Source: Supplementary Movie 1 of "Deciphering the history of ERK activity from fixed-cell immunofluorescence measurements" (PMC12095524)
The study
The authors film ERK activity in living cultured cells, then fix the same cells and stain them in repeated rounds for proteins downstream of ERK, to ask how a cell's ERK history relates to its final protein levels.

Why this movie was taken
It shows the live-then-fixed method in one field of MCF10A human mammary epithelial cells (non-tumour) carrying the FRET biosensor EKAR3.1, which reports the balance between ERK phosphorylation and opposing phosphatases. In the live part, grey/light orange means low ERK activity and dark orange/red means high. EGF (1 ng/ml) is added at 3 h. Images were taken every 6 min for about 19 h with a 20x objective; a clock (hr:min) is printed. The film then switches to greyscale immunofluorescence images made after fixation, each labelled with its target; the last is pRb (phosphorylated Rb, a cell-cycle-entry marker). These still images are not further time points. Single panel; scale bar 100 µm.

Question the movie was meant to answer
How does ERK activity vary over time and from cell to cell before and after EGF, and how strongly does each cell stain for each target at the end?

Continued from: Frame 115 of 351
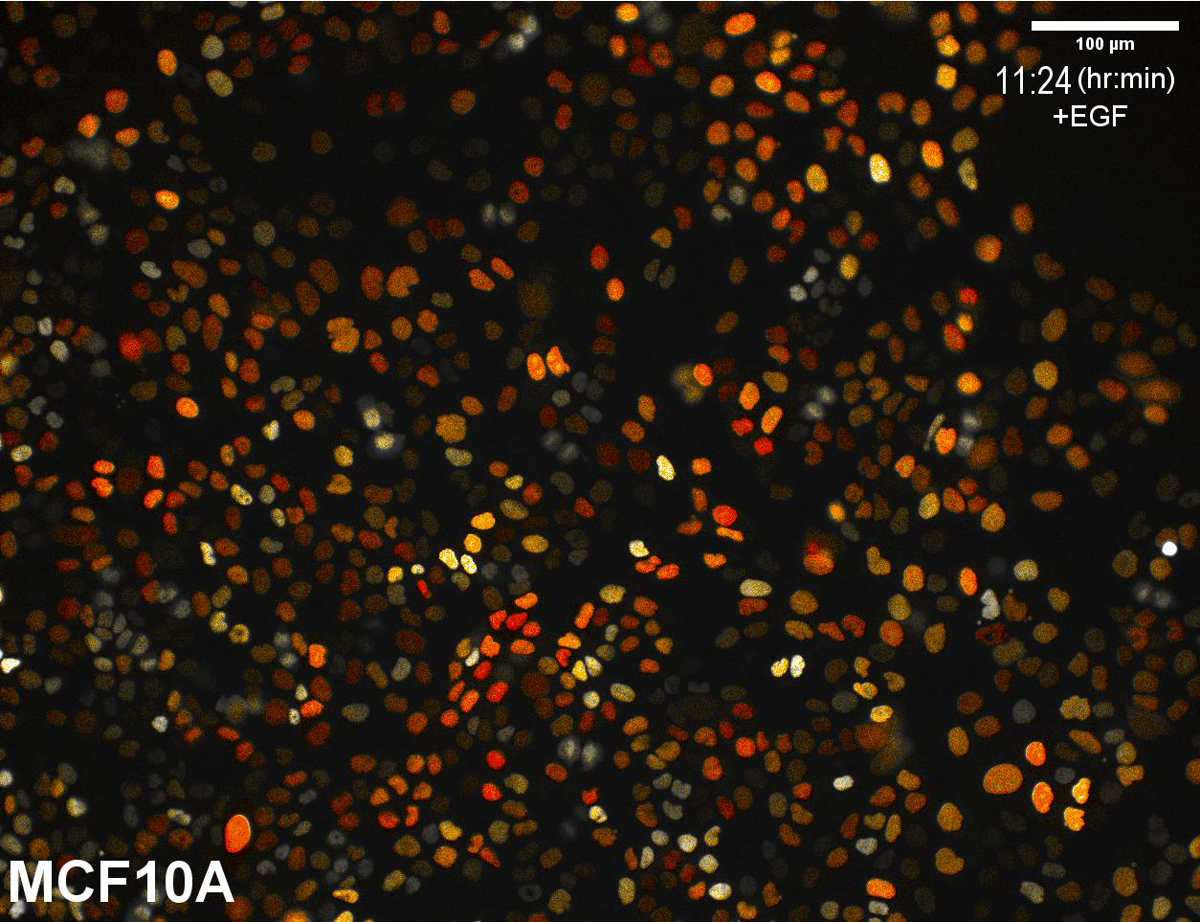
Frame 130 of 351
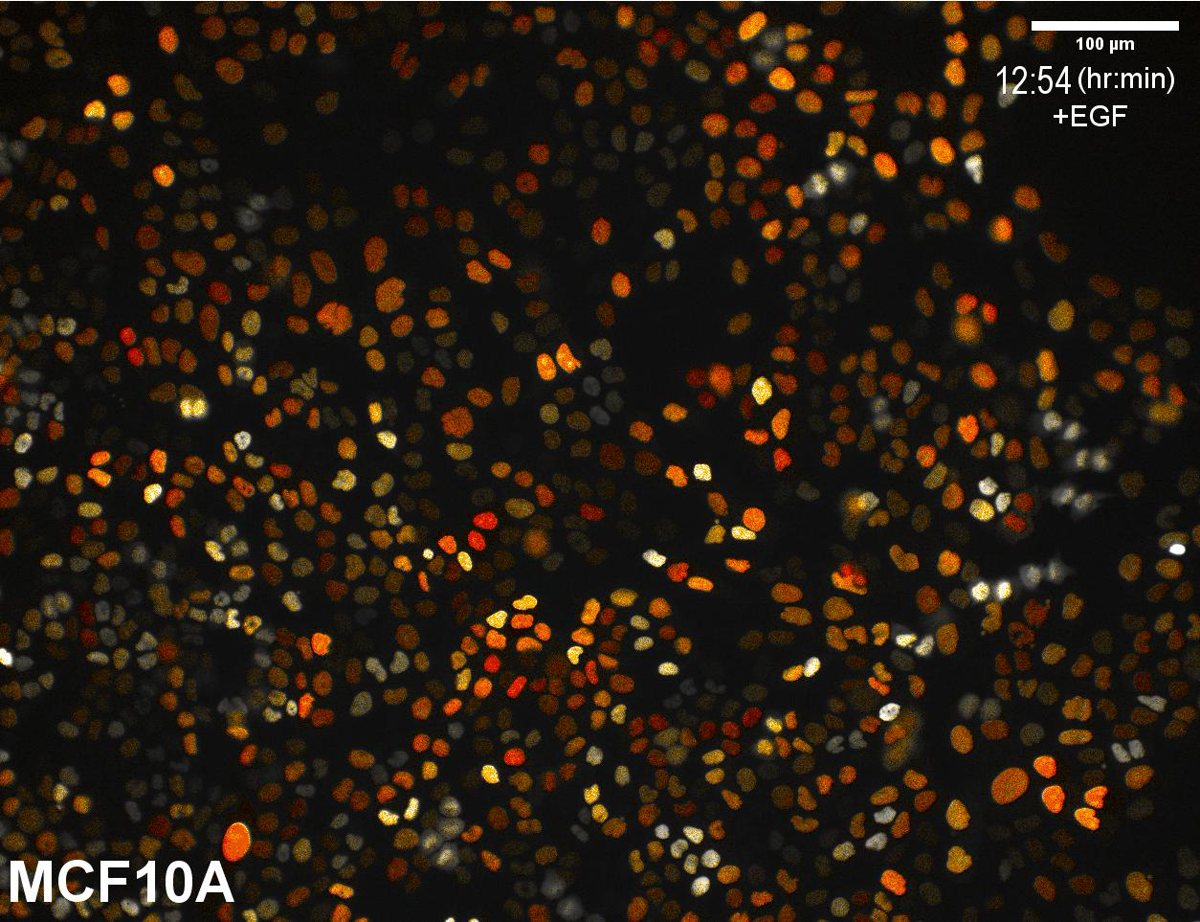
At 8.4–9.9 h of EGF, individual ERK pulses continue while several cells near the right side of the sheet complete mitosis within about half an hour. One rounds and reads high from about 11:48 to 12:24, then appears as a low pair by 12:30. A neighbour below follows slightly earlier, with its pair visible by 12:24, and others nearer the edge divide by 12:36–12:54. The high reading ends at division, again as expected from CDK1 loss. These cells were probably already past G1 when EGF arrived.

The two adjacent cells beside the central gap trade states again: the low one is high by 11:36, while its partner drifts down and is low by about 12:30. Repeated alternation argues against fixed high and low identities.

The cluster left of the gap eases from its shared high by about 12:18, making that earlier rise a transient group pulse. Several cells just above it turn high by 12:54. Local ligand relay could explain this, but so could independent pulses.

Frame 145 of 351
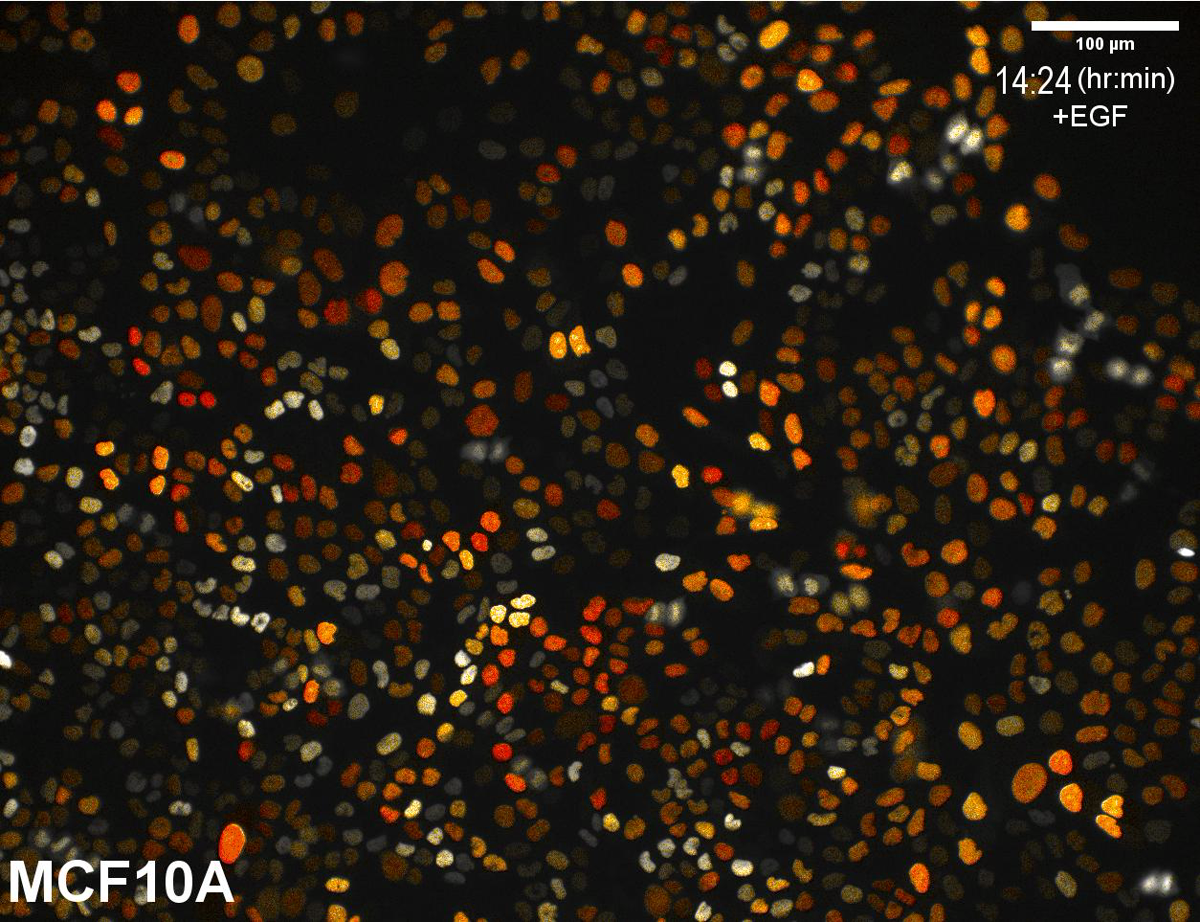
ERK activity moves from one side of a cell group to the other at 10–11.4 h of EGF. In the cluster below and left of the central gap, the left flank goes from about two-thirds high at 12:54 to about one-third by 14:06, while the right flank rises from about 70% to 90% high. Local ligand relay would give such an ordered shift, but so would staggered recovery from feedback or unlinked pulses: across the field, established neighbours do not change together more than randomly paired cells over these 90 min.

Newborn sisters also switch on together. Near the right of the sheet, one low pair jumps to high by 13:12 and a second by 13:24, probably because sisters inherit similar signalling components. Not all do so quickly: a cell beside the gap divides by 13:36, and its daughters are still low at 14:24. In another adjacent pair, one cell dips around 13:24 and recovers by about 13:42 while its partner stays low.

Further mitotic cells, including one swollen and high-reading at 14:12, give lower-reading pairs by 14:24, as before.

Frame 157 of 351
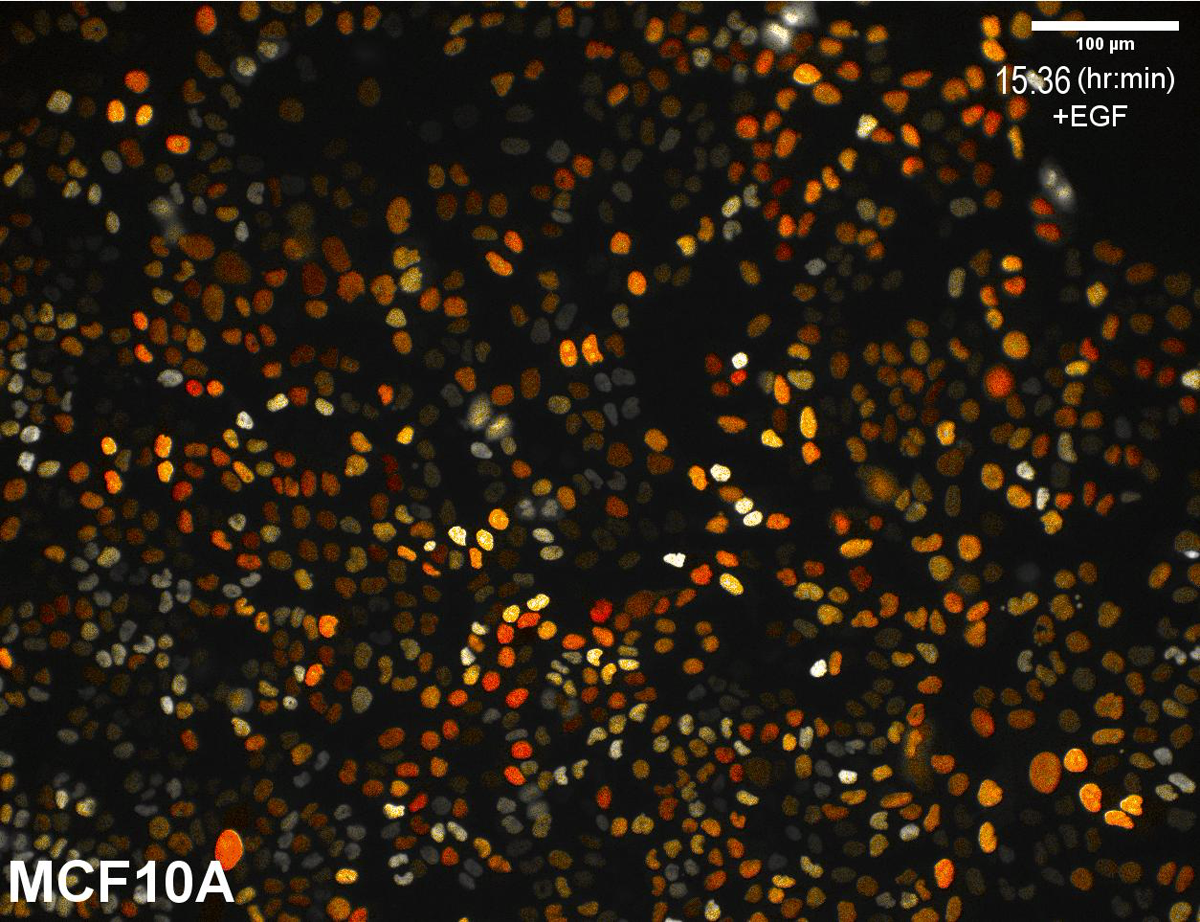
At 11.4–12.6 h of EGF, new daughters differ in how fast they regain ERK signalling, even when born close together in time. Near the upper right edge, a rounded, high-reading cell gives a low pair by 15:00, and both sisters are high by 15:24; a neighbour that rounds as they emerge yields another low pair by 15:24. Below the central gap, two pairs newly separated at 14:24 turn high by about 14:54 and 15:06, but a faint pair that emerges beside them at about 14:54 is still low at 15:18 and only slightly higher at 15:36. The older gap-edge pair, born by 13:36, finally splits: one sister jumps to high between 15:24 and 15:36 while the other remains low. Recovery is therefore switch-like, usually within 30–50 min, with a few long delays perhaps set by receptor return or phosphatase load.

The active right flank of the cluster left of the gap subsides by 15:00, then partly returns by 15:18. A small group above it falls from high to low or intermediate, mostly after 15:12. I see no clear onward spread, so relay remains only a possibility; shared feedback timing could also end such group pulses.

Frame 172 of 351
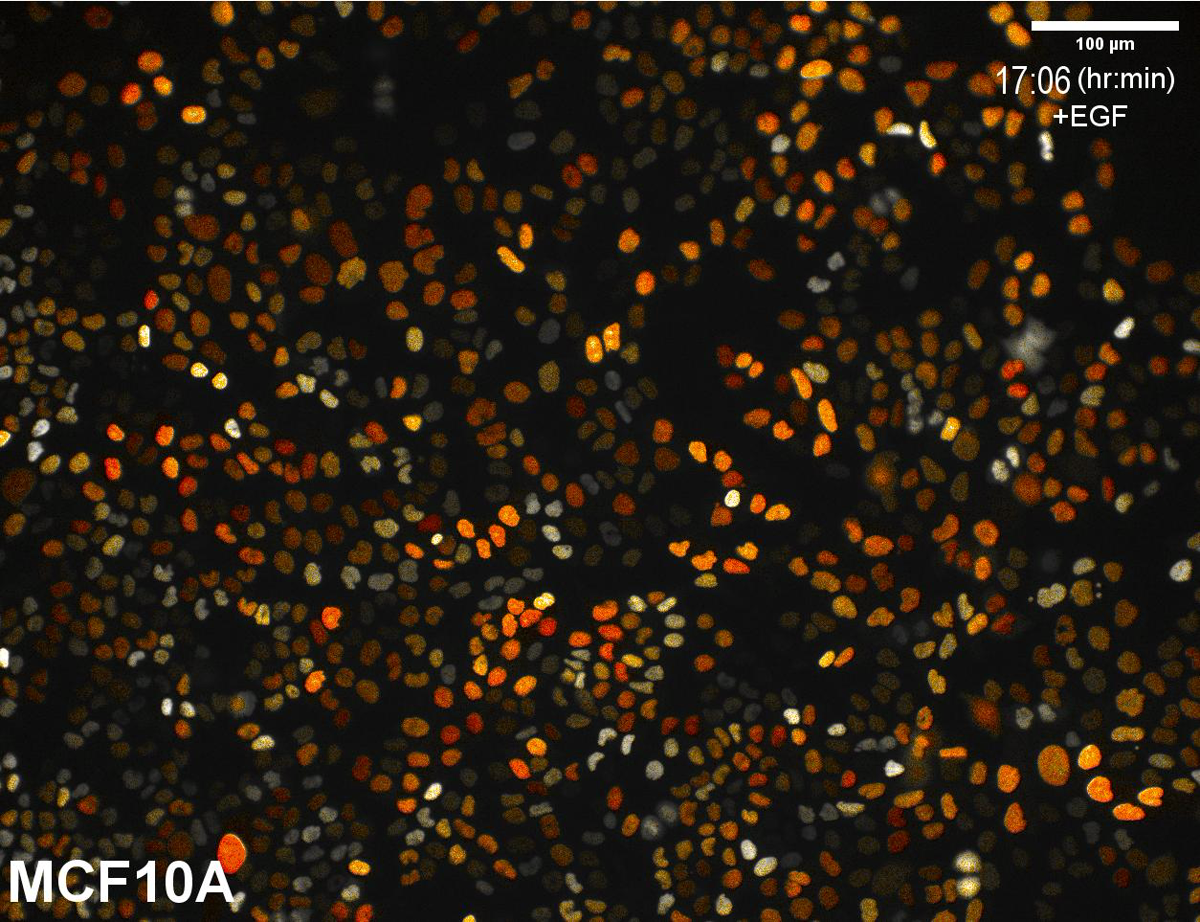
Groups of cells that had gone quiet switch ERK back on at 12.6–14.1 h of EGF. Below the central gap, several low cells along the sheet's edge become high between 16:06 and 16:24, and low cells farther along follow by about 16:48, though one stays low. The small group left of the gap that fell around 15:12 is also largely high again by 17:06. Staggered switching could come from ligand relay or from similar recovery from feedback; over this interval established neighbours elsewhere in the field do not change together more than chance, so neither is shown.

The remaining low sister of the gap-edge pair turns high by 15:48, within about 18 min of its partner, although both had waited some two hours. On the right, a rounded high-reading cell becomes a low pair at 15:54; one sister is high by 16:18 and both by 16:24. That delay of about 30 min is close to what most pairs here have shown. Another nearby pair, low at 16:24, is still largely low at 17:06. Most daughters thus reset and restart on a common schedule, probably as mitotic phosphatases subside and receptors return, while the long exceptions may reflect each daughter's own signalling balance.

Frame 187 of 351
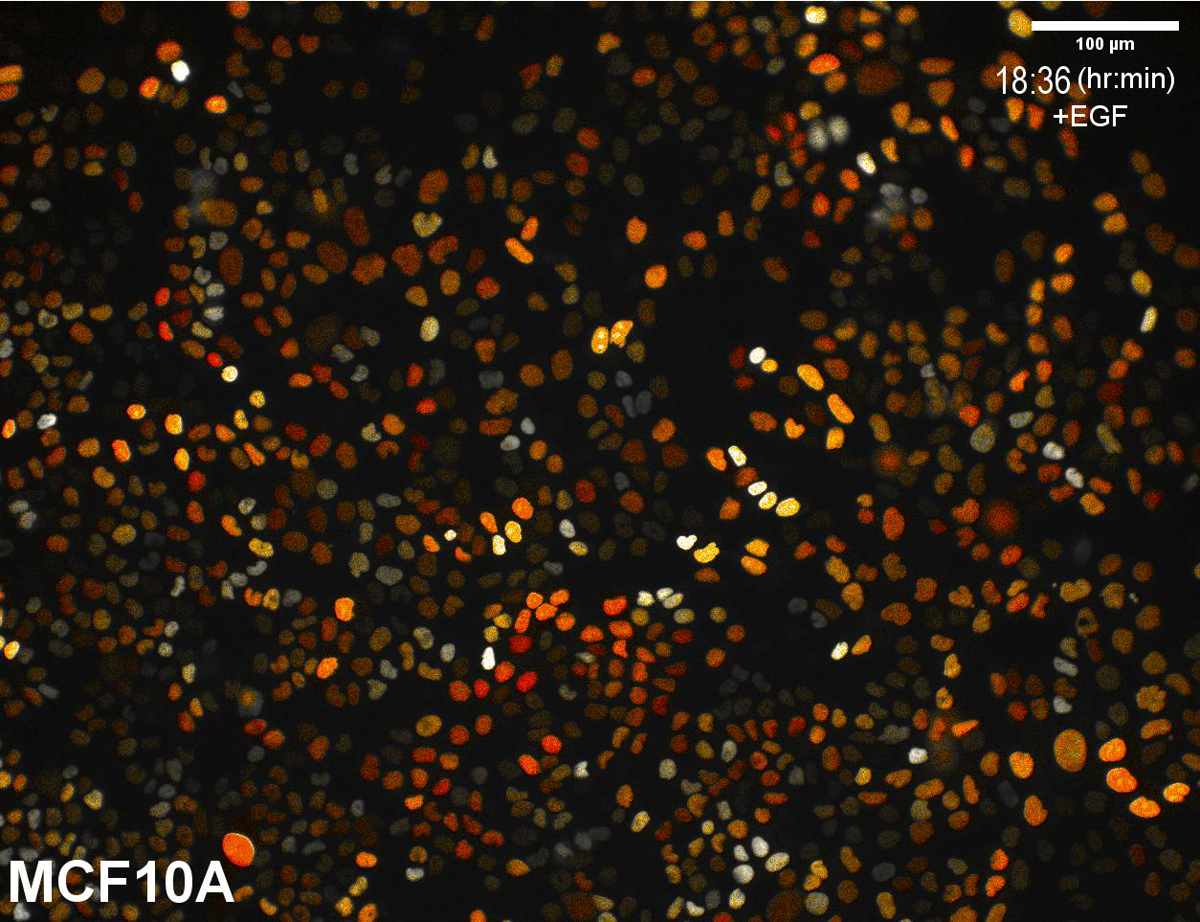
Just before the end of live recording, after 14–15.6 h of EGF, ERK activity partly re-synchronises. It sags across the field to about a third of nuclei high at 17:42–18:00, then rises to about 43% by 18:18. The cluster below and left of the central gap shows this most clearly: largely high on its left and mixed on its right at 17:06, it fades by about 17:42, then its centre and right become strongly active by 18:18, leading the left. Over this rise, established neighbours up to about 34 µm apart change alike slightly more than chance. Shared feedback timing or local ligand relay could produce this; the field also shifts by about 2 µm at 18:06, as it did at EGF addition, so a disturbance of the dish may have contributed.

Cells along the gap do not follow. Two elongated neighbours dip around 17:36 and recover by 18:06, an adjacent pair farther down falls low together by 17:24 and only one is clearly back by about 18:24, and several edge cells that had been high end low.

On the right, a diffuse, high-reading cell divides at about 17:06, and its daughters regain activity by about 17:54. With such recent reversals, short-lived ERK targets would probably reflect only the last hour or so, whereas stabler proteins could retain more history.

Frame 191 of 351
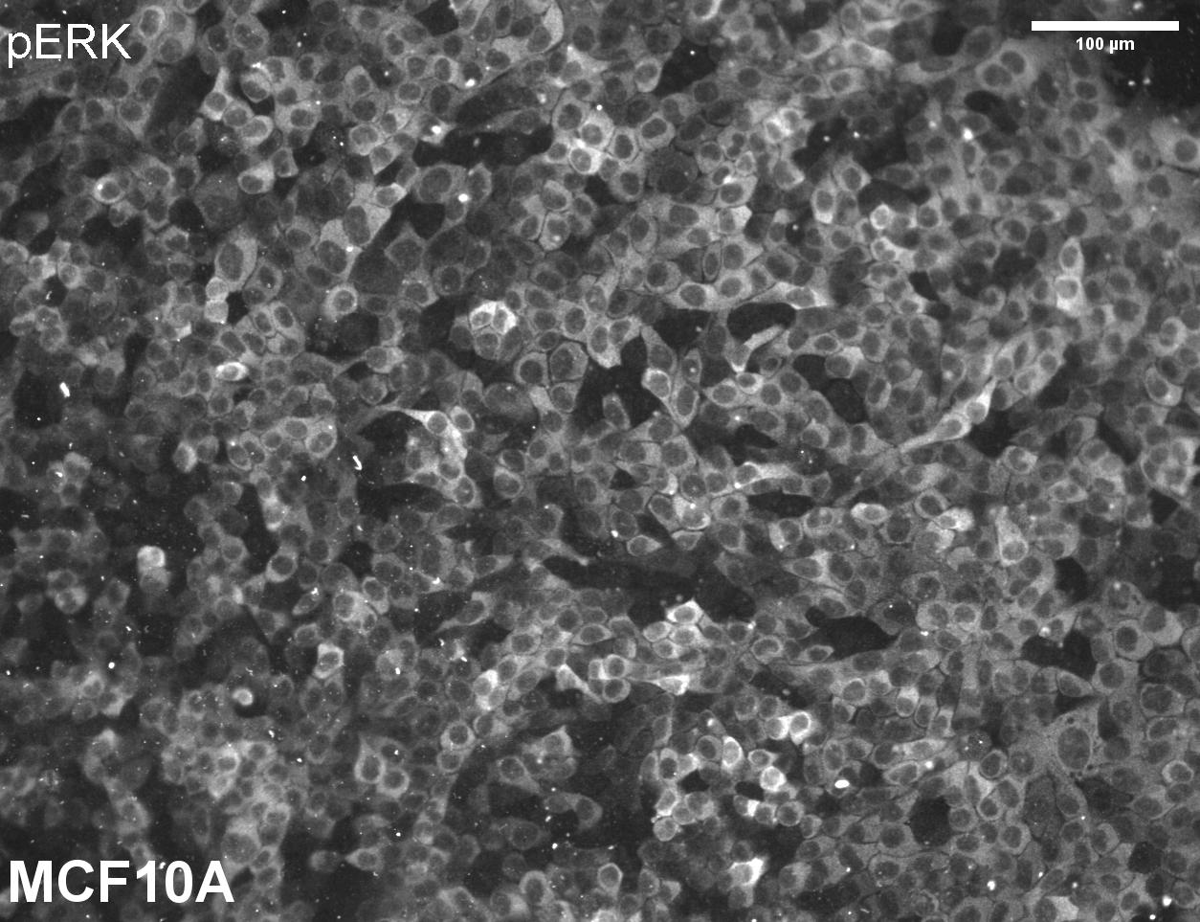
Two gap-edge cells that had ended low switch ERK back on in the last minutes of recording, by 18:54, while most neighbours barely change. The cells are then fixed and stained for pERK, the MEK-phosphorylated form of ERK. This stain catches only the final moment, so it cannot show whether a cell has just risen or has been active for hours.

pERK differs strongly between cells: a few groups, notably one in the lower middle, stain brightly beside dim neighbours. Most signal is cytoplasmic, with darker nuclei, perhaps because nuclear phosphatases remove pERK or it is held by cytoplasmic partners; antibody background may add to it. The live and fixed cells line up nucleus by nucleus, and pERK around a nucleus agrees moderately with that nucleus's last EKAR reading (rank correlation about 0.4). In the lower-middle group, the brightest pERK cells mostly sit on high-reading nuclei. The match is incomplete, as expected when EKAR reports a nuclear kinase–phosphatase balance and the stain a mainly cytoplasmic kinase.

The stain also reveals many cells between the reporter-bearing ones that carry no visible reporter, so many cells that seemed to border a gap have neighbours.

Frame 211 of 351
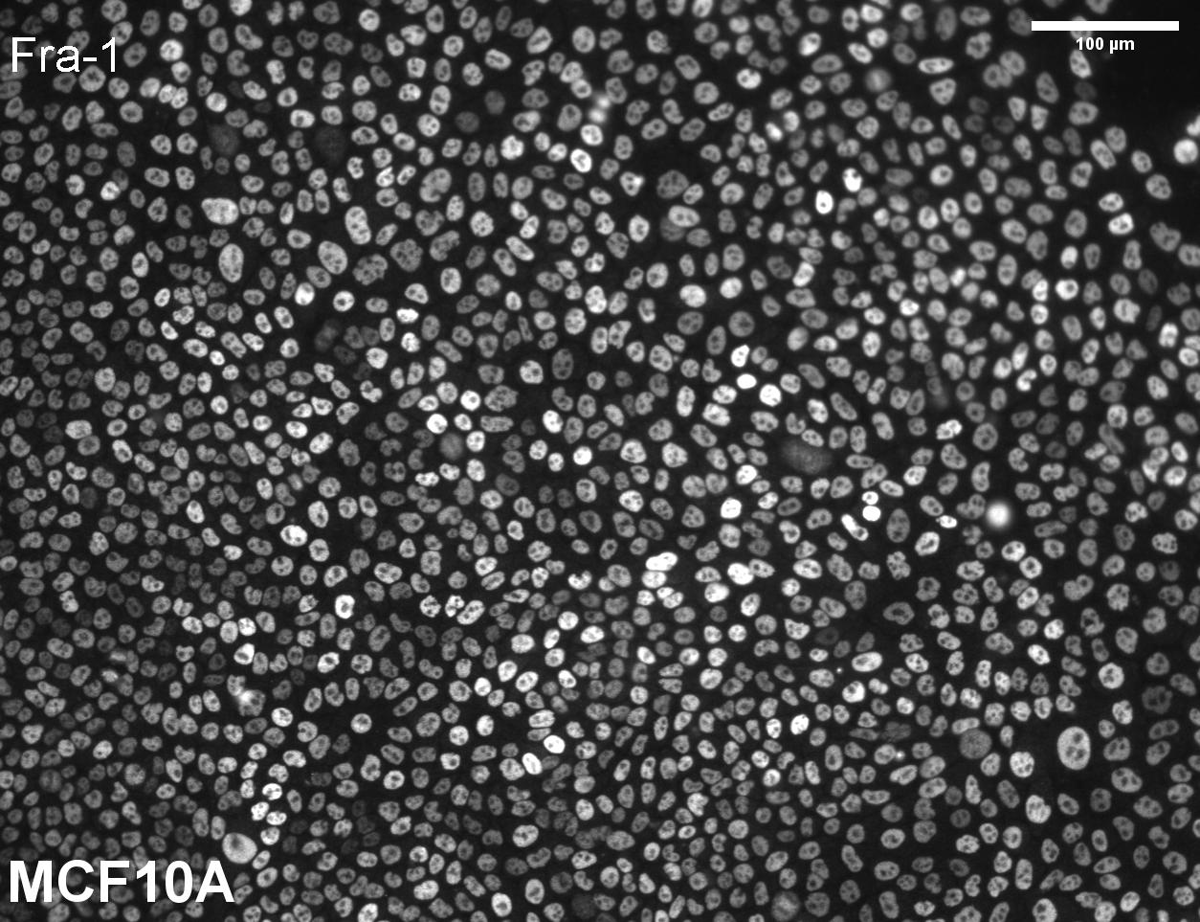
These fixed cells hold a longer-lasting product of ERK signalling: Fra-1, an AP-1 transcription factor that ERK is known to induce through transcription and to stabilise by phosphorylation. Nearly every nucleus contains some, with nucleoli excluded, but levels are graded: many cells on the crowded left are dim, while very strong nuclei occur singly and in small groups elsewhere.

Matched nucleus by nucleus, Fra-1 follows average ERK activity over the preceding 8 h (rank correlation about 0.46) better than the last EKAR reading (0.23), and cells that had stayed high for about 6 h or more carry the most. Fra-1 therefore behaves like an integrator of ERK. It also agrees moderately with final pERK, but some of the strongest Fra-1 nuclei lie in pERK-dark cells. Those cells had averaged more ERK activity than the population over the previous hours, so retention of Fra-1 after ERK fell is plausible; synthesis rates or other pathways could also contribute.

Fra-1 marks nuclei in nearly all the remaining "gaps": more than a quarter of the nuclei here carry no visible reporter. The upper right corner does look empty. A few large, diffuse, dim bodies could be mitotic cells or out-of-focus ones.

